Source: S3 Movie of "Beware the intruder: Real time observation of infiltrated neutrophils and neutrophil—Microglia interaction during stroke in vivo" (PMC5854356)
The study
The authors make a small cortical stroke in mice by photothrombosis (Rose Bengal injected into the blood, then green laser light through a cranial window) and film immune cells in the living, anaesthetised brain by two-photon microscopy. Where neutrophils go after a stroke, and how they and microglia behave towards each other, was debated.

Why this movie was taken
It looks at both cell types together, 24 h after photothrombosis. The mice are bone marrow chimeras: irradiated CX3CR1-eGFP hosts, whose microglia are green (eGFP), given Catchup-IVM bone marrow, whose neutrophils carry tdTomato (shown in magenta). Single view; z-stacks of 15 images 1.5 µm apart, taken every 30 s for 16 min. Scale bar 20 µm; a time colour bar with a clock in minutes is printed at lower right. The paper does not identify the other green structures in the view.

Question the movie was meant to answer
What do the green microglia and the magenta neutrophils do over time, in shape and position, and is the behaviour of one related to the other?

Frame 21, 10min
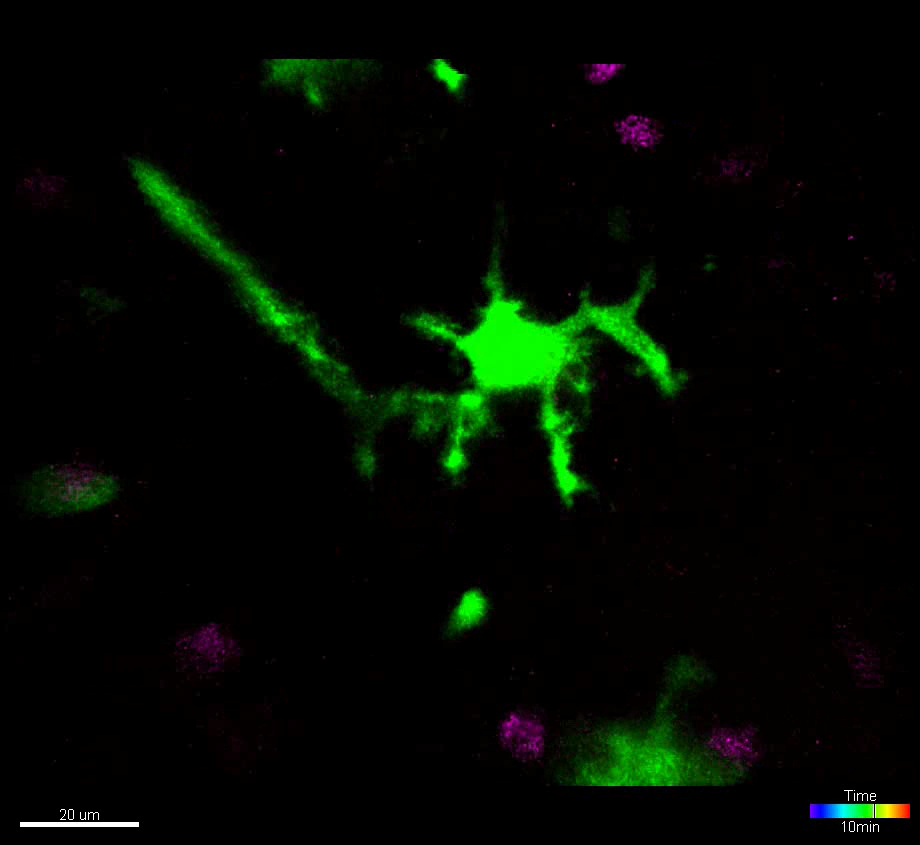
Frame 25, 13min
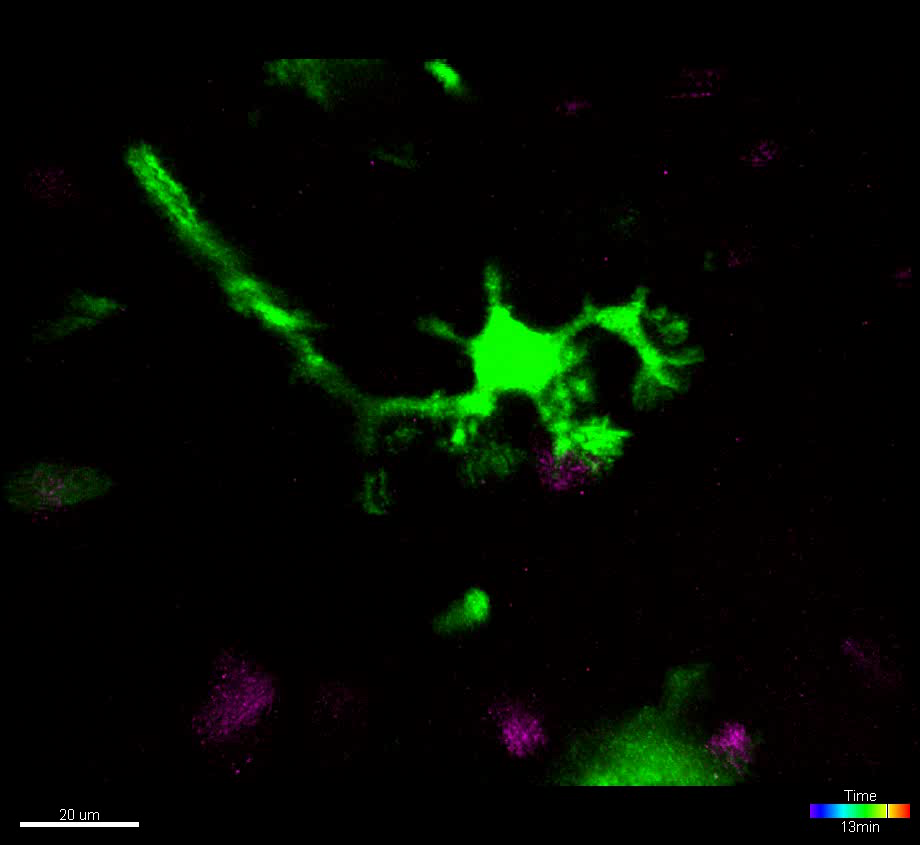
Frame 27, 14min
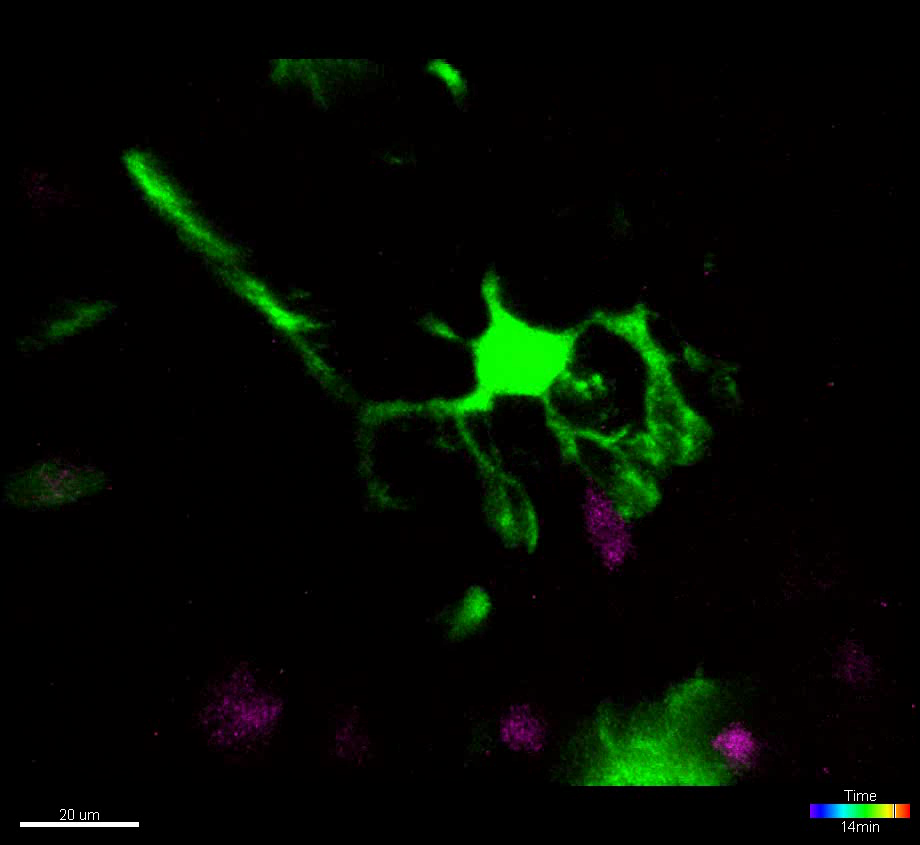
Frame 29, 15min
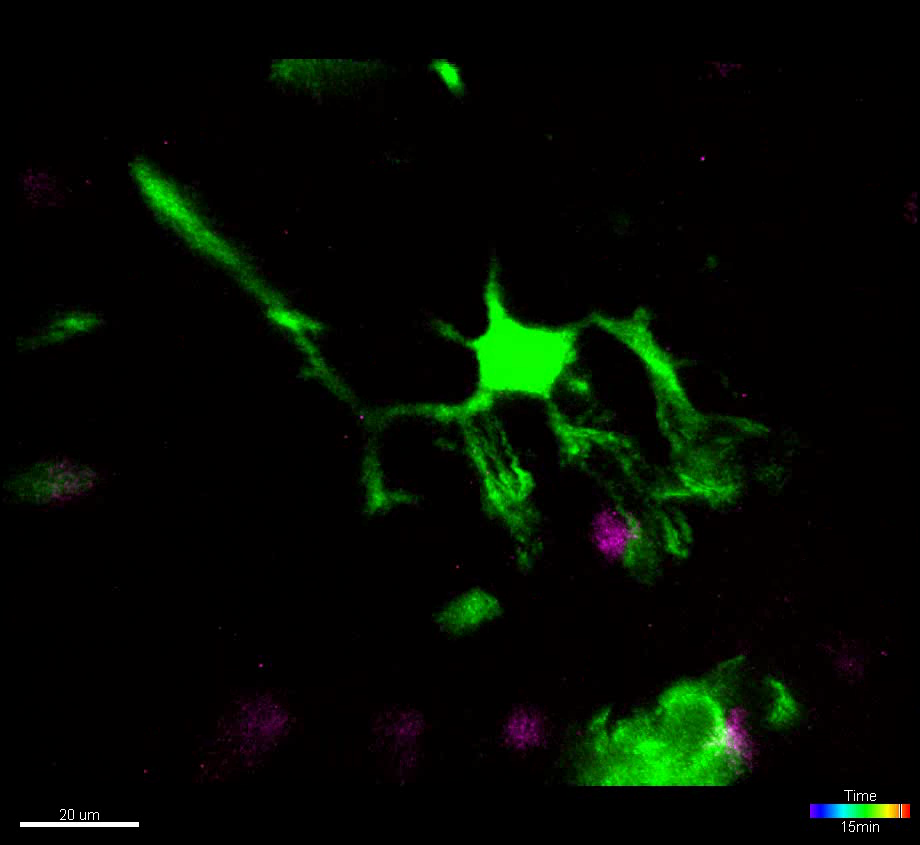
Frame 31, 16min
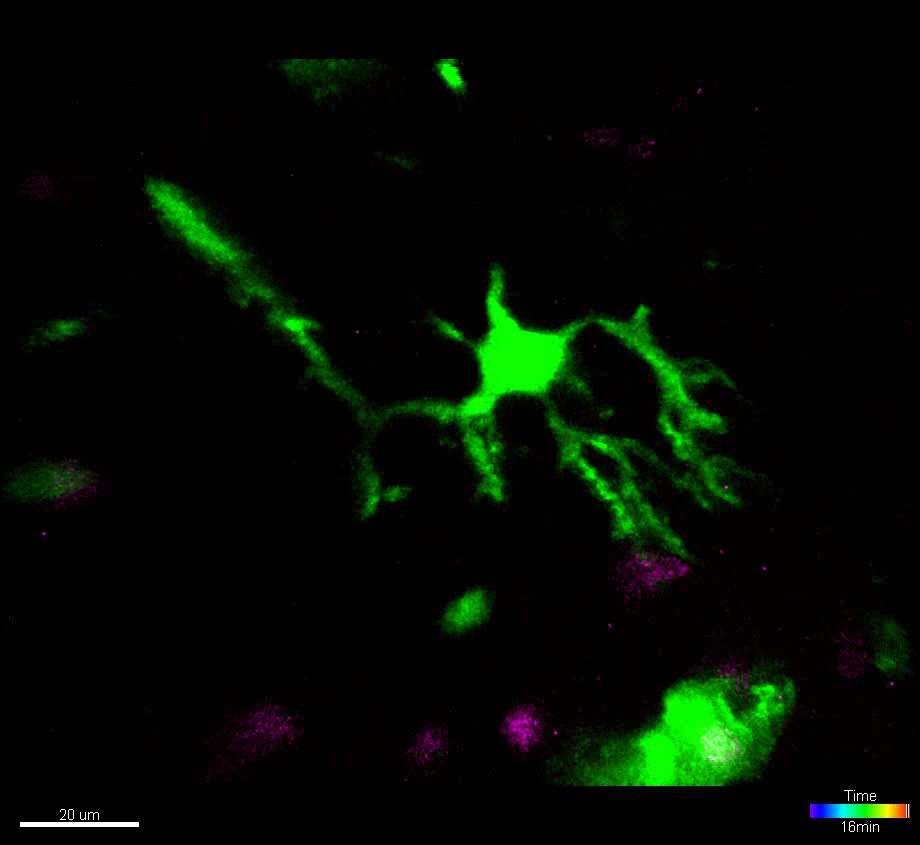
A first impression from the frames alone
The microglia changes protrusion mode across several processes within about 1-2 min, just after the neutrophil passes the branch base. Frames: for the first 11 min the periphery is mostly blunt, knobby or frayed. In frames 22-23 tdTomato lies at the branch base. In frame 24 the branch end and the thick process both grow loops. By frames 25-26 the process beneath the soma and the stub of the long process also show thin sheets or loops with bright rims, although no neutrophil is visible there. Knowledge: a local receptor input can spread through a cell by calcium, Rac/PI3K signalling or membrane tension. Inference: a brief, close passage could trigger a ruffling state across much of the cell. Growth away from the neutrophil would then be a downstream effect and not evidence against a link. The upper and left processes change little, so the response would be regional. A tissue cue such as released ATP or a spreading depolarisation, or a focus shift that sharpens sheets, could give the same picture. n = 1.

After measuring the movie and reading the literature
A microglia's sudden fan is not isolated
One microglia in a stroke-damaged mouse brain suddenly pushes out thin sheets from four processes at once, but the paper's wider movie of the same field shows two neighbours doing so within about 1.5 minutes, so the passing neutrophil cannot be taken as the trigger from this recording.

What limits this comes first: one recording, no raw z-planes, no visible cue, and no chance test of the timing or direction that I lean on.

The change in the central microglia is real. Its new territory is 24-565 pixels per frame in frames 14-24, then 3158 and 4246 in frames 25 and 26. Four of six measured regions (thick process, lower branch, beneath the soma, stub) step up in frame 25; the upper and left processes do not. The stub's rise is small and lasts one frame. Loops and bright-rimmed sheets are plain by eye. Because the four sites rise in the same 30 s frame, a signal spreading from a contact cannot be shown. Soma movement, repeated frames or a focus jump do not explain it; slow focus drift is possible.

The passage was not brief. The neutrophil settled under the thick process at frame 9 and lay there for minutes before crossing the branch base at frames 22-23. Smaller bursts occurred during that stay, but nothing comparable.

S1 proved to be a wider view of the same recording (6 of 6 tested frames). In it, 2 of 12 other boxed regions begin sustained growth within about 1.5 min: the lower-middle microglia at frames 24-25 and the bottom-left cell at frame 27. The three grow into one gap. So this response is not isolated, and the first reader's own refutation test is partly met.

Several measurements speak against a shared target. The point was fitted afterwards; the fit fails in frame 31 for all three cells and is poor for the bottom-left cell in several frames; the lower-middle cell's growth in frames 24-27 fits the central neutrophil's position better than the gap. Neutrophils lie near all three cells. Fan bursts are common, in 5 of 13 regions at some time, so coincidence is a serious rival. A fan in the middle cell had almost no neutrophil signal nearby, but magenta was dim across the field then.

I therefore rate a shared local episode 0.35, coincident independent bursts 0.3 and a neutrophil trigger 0.3. Cause and mechanism are untested.

The paper shows this cell in Fig 2B as extending protrusions towards the neutrophil. Joint responses of nearby microglia to neutrophil contact (PMC7753044) and reaching towards focal injury (PMC4424843) are known. What is left is the common onset and the two neighbours: a caution about the published reading, to be settled by aligned passages in raw stacks from other animals.

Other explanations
1. Neutrophil passage or contact triggers the ruffling (first reader) or extension towards it (authors). 0.3. For: base crossing 1-1.5 min before onset; the nearest sheets follow and touch it in frames 28-31; smaller bursts occurred during its pocket stay (842 px beneath soma at frame 13; 483 px thick process at frame 17), so the stay was not wholly without response; both neighbours have magenta within 3 µm (lower-middle 813-1069 px and bottom-left 555-760 px in frames 23-26), so separate contacts are possible. Against: no comparable outburst in the minutes after frame 9; 2 neighbours start within 1.5 min; central growth mostly not directed at the neutrophil.
2. Independent, intermittent fan bursts that coincide. 0.3. For: bursts at other times in the middle cell (frames 4-7), lower-middle (13-15), top-right (10-13) and right-middle (13). The middle cell burst with 0-7 magenta px within 3 µm, though magenta was dim across the field in frames 2-8, so a dim neutrophil may be missed. Against: close timing and converging directions, neither tested against chance.
3. Focus shift or artefact. 0.05. For: slow sharpness loss. Against: fronts advance frame by frame in opposite directions in different cells; static spots hold.
4. Spreading depolarisation. Below 0.05: no ordered wave seen, several regions quiet.

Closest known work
Nearest, PMC5854356 (opened; source): same cell, three protrusions reported as a response to the neutrophil. Left as new: the common onset in four processes of one cell, and the fans of 2 neighbours within about 1.5 min.
PMC7753044 (opened): LPS-inflamed mouse brain; nearby microglial processes stretch towards a neutrophil-microglia contact over 50 min. Same: several microglia respond together. Differs: a visible contact as target, stretching rather than sheets, another model.
PMC4424843 (opened): processes reach towards focal laser injury; synchronised calcium transients in 3 of 23 sessions in LPS-primed mice. Differs: known injury, no neutrophil.
PMC4634193 (abstract opening only): altered microglial motility after status epilepticus.
The group's earlier stroke paper (source reference 4) was not found and not read; its sheet-like protrusions may already cover the morphology.

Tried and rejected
Texture and unaligned frame-to-frame turnover gave weak contrast with noisy early frames; replaced by new territory against a six-frame history, with and without alignment. Spread with distance from contact: not resolvable. Global focus jump: not found. S2 as a matched passage: unsuitable. Not run: permutation test of direction and timing, and alignment of all neutrophil passages in S1. S1 magenta counts around the central cell rise with the printed track and were not used. Searches on sheet-like transformation and spreading depolarisation: titles and openings only.

